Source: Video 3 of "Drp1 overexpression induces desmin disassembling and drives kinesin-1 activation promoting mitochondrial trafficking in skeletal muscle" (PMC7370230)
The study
The authors use mice that overexpress Drp1, a protein that mediates mitochondrial fission, specifically in skeletal muscle (Drp/MC mice). They compare mitochondria and the cytoskeleton in their muscle with those of wild-type (WT) mice. Both are crossed with PhAM mice, whose mitochondria carry a photo-activatable fluorescent label.

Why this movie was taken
It is part of the live-imaging comparison of mitochondria in cultured myotubes, in which individual mitochondria were tracked by hand. Myotubes were made from satellite cells of the mice, differentiated for 48 h, and kept at 37 °C and 5% CO2. Upper panel: WT; lower panel: Drp/MC/PhAM. Green: mitochondria (PhAM label, 488 nm excitation). Spinning-disk confocal, 60x objective; one image every 10 s for about 10 min (60 frames in the file). No clock or scale bar is visible in the first and last frames, and the scale is not stated for the video.

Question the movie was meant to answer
How do individual mitochondria move over about 10 min in WT and Drp1-overexpressing myotubes, and does the distance they travel differ?

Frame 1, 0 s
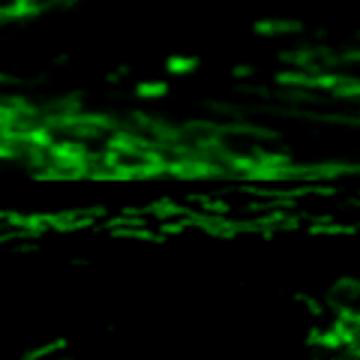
These myotubes are multinucleated cells formed by fusion of satellite-cell-derived myoblasts, and at 48 h of differentiation they are still building their contractile apparatus. The PhAM label, Dendra2 targeted to the matrix, marks their mitochondria. In other cells, kinesin and dynein haul mitochondria along microtubules, while actin, intermediate filaments and ER contacts anchor them. Drp1 assembles on the outer membrane and constricts it, opposing mitofusin- and OPA1-driven fusion. Extra Drp1 could yield smaller, more easily carried organelles, or alter transport through the cytoskeleton; tracking will test whether the distance travelled changes.

At the start, mitochondria in both genotypes lie mostly along one axis, probably the myotube's long axis and its microtubule tracks. The WT cell holds a dense, overlapping network with a few short, isolated mitochondria beside it, which should be the easiest to follow. The Drp/MC mitochondria form a narrower band of thin, often branched-looking threads, with a tangled cluster probably belonging to a neighbouring cell. Drp1 overexpression has therefore not reduced them to uniform fragments here, although mitochondria packed end to end could look continuous at this resolution. Dark gaps in the WT network may be nuclei or simply mitochondria-free cytoplasm. Motility cannot be judged from one frame.

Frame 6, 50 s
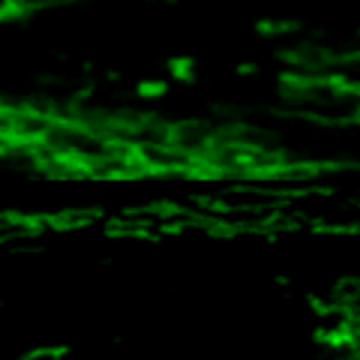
These 50 s show mitochondria in both genotypes mostly jostling and bending in place instead of travelling, as expected if most are tethered or held by neighbours and only a few are hauled by motors. The WT network remodels more visibly: a loop of mitochondria near its middle, around a dark gap, loses its outline by about 20–30 s, and a faint thread projects from the network's edge from about 40 s. Overlapping mitochondria sliding or changing focus could produce this, so it is not proof of fusion or fission. Of the two bright isolated WT mitochondria, one stays put while its neighbour changes from elongated to compact and angular, perhaps by turning or folding on a fixed attachment.

The Drp/MC threads largely keep their arrangement, with small lengthwise shifts; a lone thread bends and flattens. A small mitochondrion appears beside the tangled cluster at 50 s, either carried there or entering focus. The WT mitochondria look thicker, so magnification may differ, and distances cannot be compared by eye.

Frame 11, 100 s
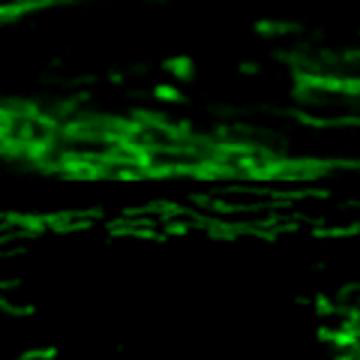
A few mitochondria in each genotype now travel, while most are still held in place. In WT, the isolated mitochondrion that had stayed put barely moves until about 80 s, then slides along the myotube axis by 100 s. Its front end tapers, as if motors pull it by that tip after a tether lets go. A WT bundle also draws its free end back along the same axis. In the dense network, gaps narrow, fill and reopen within tens of seconds, so these are probably mitochondria-free cytoplasm rather than nuclei.

The main Drp/MC band shifts slightly lengthwise but keeps its layout. Away from it, a thread enters from 60 s, advances until 90 s and is partly withdrawn by 100 s. This reversal fits opposing kinesin and dynein, or elastic recoil from an anchor. Small, faint mitochondria appear in new places almost every frame; one may be shuttling rapidly, but 10 s sampling cannot distinguish this from several passing through focus.

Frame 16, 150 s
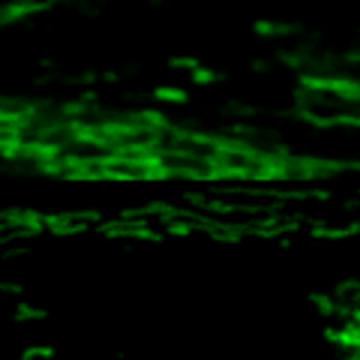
Two isolated pieces now separate from larger mitochondria, one in each genotype, and either could be a division. In WT, the compact, angular mitochondrion splits into two lobes at 140 s and lies as a thin rod and a rounder piece by 150 s. The rounder piece has moved along the myotube axis with a faint tail ahead, probably pulled by motors. Two stacked mitochondria sliding apart would look the same, and would also explain the angular shape that I earlier put down to folding. Its neighbour's run has ended: it lies as a rod from 110 s and only rocks in place.

In Drp/MC, a short rounded bud sits on the side of a main-band thread until 110 s. At 120 s the bud is gone and a dot of similar size lies just off the same thread, where it stays. Losing the bud as the dot appears makes pinching off by Drp1 plausible, but a small mitochondrion that had only been touching the thread would look the same. The thread that withdrew earlier curls by 130 s, then stretches forward as a branched shape by 150 s, still reversing. The WT network keeps rearranging; the main Drp/MC band holds its layout.

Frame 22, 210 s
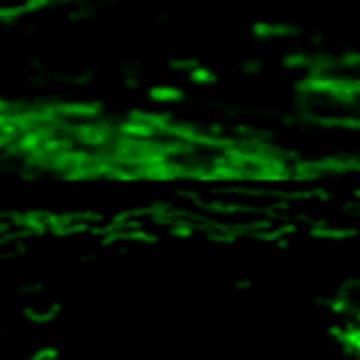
A small Drp/MC mitochondrion makes the clearest sustained run so far. It appears beside the tangled cluster at 180 s and advances away from it in successive frames to 210 s, its steps shortening. One direction and regular progress suggest a single organelle carried by motors, probably along a microtubule, rather than several passing through focus. The cluster's outlying threads thin and shorten over the same period, so it may have come from there, but no detachment is visible. The formerly branched mitochondrion bends into a U by about 170 s and mostly flexes afterward, as if held at attachments, while the main band keeps its layout.

In WT, the two pieces from the possible division stay close together, so the round one's run was brief and division remains unproven. The dense network keeps rearranging: a short mitochondrion at its edge becomes a longer rod by 200 s, through sliding, end-to-end joining or a change in focus. The hooked end of a separate thread disappears around 190 s, leaving it straighter.

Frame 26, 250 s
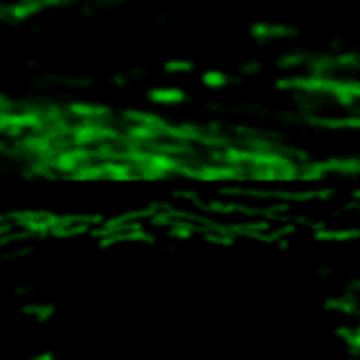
A short-range Drp/MC traveller appears to reverse. The small mitochondrion that had left the tangled cluster slows, shifts slightly back by 220 s and turns in place at 230 s. A fainter one lies well back toward the cluster at 240 s and nearer still at 250 s. If it is the same organelle, its motors probably switched from one polarity to the other, but the large jump leaves its identity uncertain. The U-shaped mitochondrion folds into a compact form by 230 s, then reopens as a branched or triangular shape, again changing shape more than position. The main band holds its layout.

In WT, the round piece resumes moving along the myotube axis after 220 s, so its run was not over, as I had suggested. The rod briefly shortens at 230 s, then re-elongates and ends slightly the other way, so the two now move independently. A separate bundle shoots out a tapered tip by 240 s and partly withdraws it by 250 s, consistent with motor pulling against an anchor. Its dense network still rearranges locally.

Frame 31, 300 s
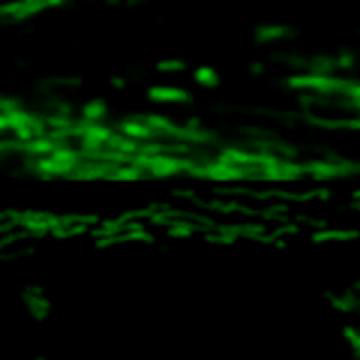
Another interval of shape change more than transport: mitochondria in both genotypes fold, stretch and round up while staying close to where they are held. In WT, the rod at the network's edge shortens steadily and is a compact, rounder body by 300 s. It could be contracting, swelling or tipping on end, which one focal plane cannot separate. The round piece steps back by 260 s and then pauses, while the nearby rod slides slightly away in the last 10 s. The tapered tip of the separate bundle withdraws further by 300 s.

In Drp/MC, the branched mitochondrion straightens into a long thread by 260–270 s, then recoils into a hook and finally a clump, as if pulled and released. A dot above it at 270–280 s is no longer separate by 290 s, and the clump's total label signal is then about a fifth higher. The dot has therefore probably met the thread instead of leaving focus, but fusion and simple overlap would look the same. The lone thread beside the main band becomes wavy, perhaps buckled by forces along its length. The possible returning traveller is lost at 260 s, so its reversal stays unconfirmed.

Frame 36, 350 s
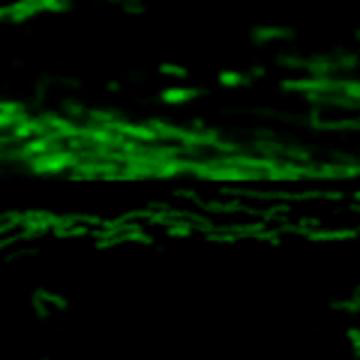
Transport remains brief and stepwise. In WT, the round piece creeps along the myotube axis until 330 s, puts out a faint leading tip, jumps ahead by 340 s and then pauses, as if motors pulled on that tip until a tether yielded. The nearby rod also shifts the same way early on, then becomes a compact body with a tapered front without advancing much further. The separate bundle sends a faint tip along the axis by 310 s and withdraws it again by 350 s, repeating its earlier cycle and strengthening the case for pulling against an anchor. The rounded mitochondrion at the network's edge stretches into the network at 320 s and is no longer separate by 330 s; it may have fused, slid among others or left focus.

In Drp/MC, the dot that left its thread at 120 s returns: it drifts back alongside and sits on the same thread as a bud by 350 s. Refusion is possible, but so is a small mitochondrion that only touches and leaves. That thread's end also meets a brighter neighbour at 340 s, and the two look continuous. The clumped mitochondrion reopens into a V by 330 s. The wavy lone thread straightens and shifts lengthwise, consistent with release of buckling. Contacts are therefore changing inside a band whose overall layout holds.

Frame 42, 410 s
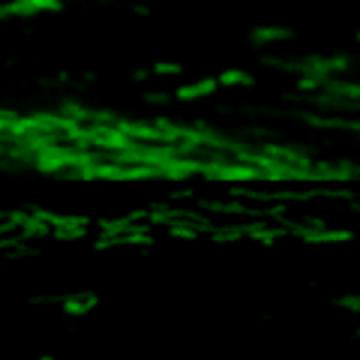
Motor-driven stretching now gives way to net displacement in both genotypes. In WT, the compact mitochondrion with a tapered front lengthens along that tip by 360–370 s, then its rear follows by 390 s. By 410 s it is a rod lying almost end to end with the round piece, with a gap still between them. The same tip-first sequence recurs here, as if motors pull the front before a rear tether yields. The round piece elongates by 370 s as a faint dot ahead of it disappears, through fusion or overlap. The separate bundle draws back sharply at 370 s and by 390 s is reduced to short pieces, through retraction, breakage or loss of focus. In the dense network, a mitochondria-free gap widens until 400 s, then fills within 10 s, again too fast for a nucleus.

In Drp/MC, the V-shaped mitochondrion folds into a clump by 380 s, then advances while reopening, so it is no longer just flexing in place. A faint thread appears behind it at 390 s and reaches it by 400 s. The main band also loosens: a continuous-looking arched thread is interrupted from about 390 s, and the end-to-end contact made at 340 s thins and opens by 400 s. Fission or overlapping ends sliding apart would explain either.

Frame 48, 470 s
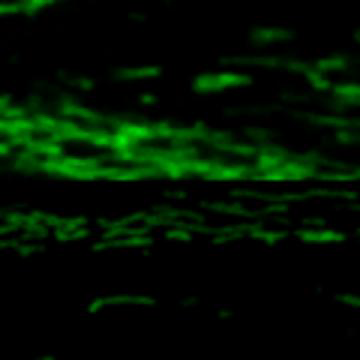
Separate WT mitochondria now meet, while a Drp/MC mitochondrion continues its run. In WT, the rod closes on the round piece by 420 s, and they look continuous from 430 s. Its rear then catches up, leaving a shorter, thicker body by 470 s. Mitofusins and OPA1 may have fused them, but the thickening also fits one sliding over the other, and a shared matrix label cannot show mixing. A nearby short rod and a dot likewise become one rod by 440 s. Beside the collapsed bundle, a fainter thread extends a thin tip steadily along the axis from about 440 s. In the dense network, a gap opens from 420 s and stays open beside a brightening knot, as if mitochondria are pulled aside and pile up.

In Drp/MC, the folded mitochondrion sends an arm forward along the axis by 430 s; its hooked rear lags, then partly straightens by 470 s, consistent with motors pulling the front. The faint thread that reached it is left behind and lost by 430 s, so no joining is supported. The main band mostly holds its layout.

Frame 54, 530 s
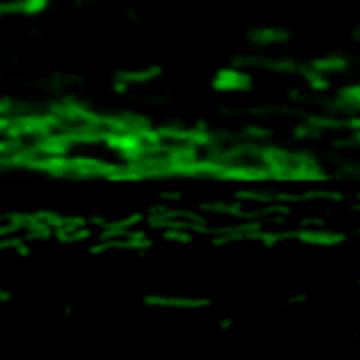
The folded Drp/MC mitochondrion turns its intermittent pulling into the clearest sustained run so far. Its hooked rear straightens by 490 s, and the whole thread then slides the same way. Between 470 and 530 s its rear advances by about nine-tenths of the thread's length, more than half of that after 490 s. Motors along a microtubule are the likely drive, with the rear no longer braked by a tether. A faint piece ahead is lost as a separate object by 500 s, through overlap, fusion or a change in focus. In the main band, the two threads that parted at 400 s regain a thin link, so their contact is reversible; the layout otherwise holds.

In WT, the joined body compacts instead of travelling: its rear draws in until 510 s while its front stays put, as if the front were anchored. A dot seems to run along the axis from 480 to 500 s, then steps back and parks beside a rod. The thin thread beside the collapsed bundle stays extended, unlike the tips that withdrew earlier. The gap in the network persists and widens beside the bright knot, so this mitochondria-free space outlasts the earlier ones.

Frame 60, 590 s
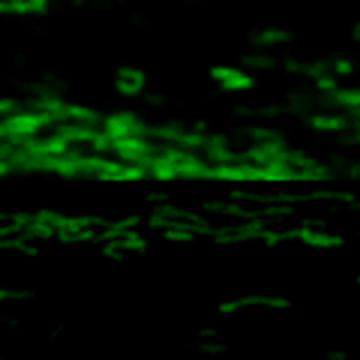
The folded Drp/MC mitochondrion keeps running until about 570 s, covering more than its own length since 530 s, then stalls and bends into a shallow arch, as if its front met resistance or a new tether caught it. A faint piece ahead meets its front at 560 s and is no longer separate by 570 s. The thread gains little lasting length, so overlap or focus loss is as likely as fusion. The main band keeps its layout, though one edge thread hooks into a branched shape.

In WT, the rod and its neighbouring dot curl into a ring by 560 s, then open into a C. The dot may have been the rod's own bent end. The joined body resolves into two offset lobes, favouring overlap or folding over the complete fusion considered earlier. The thin extended thread looks broken into a row of pieces at 570 s, by division or by parts leaving focus. The bright network knot splits by 550 s and the gap beside it narrows after 560 s, while another opens nearby: crowding redistributes locally.

These few long runs cannot establish a genotype difference; that needs pooled tracks.

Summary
In these myotubes most mitochondria stay roughly where they are, probably tethered or hemmed in by neighbours, while a few move in short, mostly lengthwise steps that suggest motors on microtubules. From 0 to 100 s, most jostle and bend in place. In WT, an isolated mitochondrion slides at 80–100 s and another becomes two pieces at 140–150 s, by division or separation of overlapping bodies. The dense WT network keeps rearranging, opening and closing mitochondria-free gaps. WT movement is repeatedly tip-first: a tapered front extends, then the rear follows (360–410 s) or the tip withdraws. Two WT bodies meet at 420–430 s but show two lobes at 590 s, so complete fusion is doubtful.

In Drp/MC, the main band of threads keeps its layout despite extra Drp1, but contacts within it change: a bud becomes a separate dot at 120 s and sits on the thread again by 350 s, and two thread ends meet at 340 s, part by 400 s and later relink. One thread beside the band flexes and folds until about 380 s, then advances, runs steadily from about 490 to 570 s, and stalls.

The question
Partly answered. The movie shows how individual mitochondria move: most stay local in both genotypes, and the rest alternate pauses, reversals and short runs. The longest journey is in Drp/MC: the thread at 300, 410 and 590 s moves by about three of its final lengths. The isolated WT mitochondria advance roughly one to two and a half of their much shorter initial lengths over the whole movie (0, 150, 410 and 590 s), so on screen the thread goes about three times as far. This hints at greater travel with extra Drp1, but it rests on one thread. Local rearrangement runs the other way: over 100 s the pattern correlation falls to about 0.4–0.6 in the WT network and only 0.8–0.9 in the Drp/MC band, though crowding, depth or magnification could cause that. WT detail is coarser, so the panels may differ in scale. The Drp/MC band also drifts sideways by about one mitochondrial width, and the tangled cluster, probably in a neighbouring cell, slides steadily to the field edge and is gone by 590 s. Cell movement can therefore add to tracked distances. Pooled tracks from many cells, corrected for it, are needed.

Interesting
1. A Drp/MC bud leaves its thread at 120 s, stays nearby and sits on the same thread again by 350 s. Fission followed by fusion occurs in other cells [PMC3359327], but a small mitochondrion touching, leaving and returning would look identical. I am confident of the sequence, not of membrane scission. Test: photoconvert the thread's label and see whether the dot keeps and then shares it, with Drp1 tagged.

2. WT mitochondria extend tapered tips that either draw the body forward or withdraw (230–250, 310–350, 360–410 s). This suggests motors pulling against tethers. In other cells the kinesin KIF5B extends thin mitochondrial tubules that also retract [PMC7478960]. I am fairly confident of the pattern, not of the mechanism. Test: label microtubules and ER, sample every second, and depolymerise microtubules or deplete kinesin-1.

3. A WT mitochondrion curls into a ring by 560 s and opens into a C by 590 s. In other cells, rings are studied as a sign of stress [PMC12377718], and illumination could be one; simple bending is also possible. The shape is clear, its cause uncertain. Test: vary the light dose, add an antioxidant, and image membrane potential.

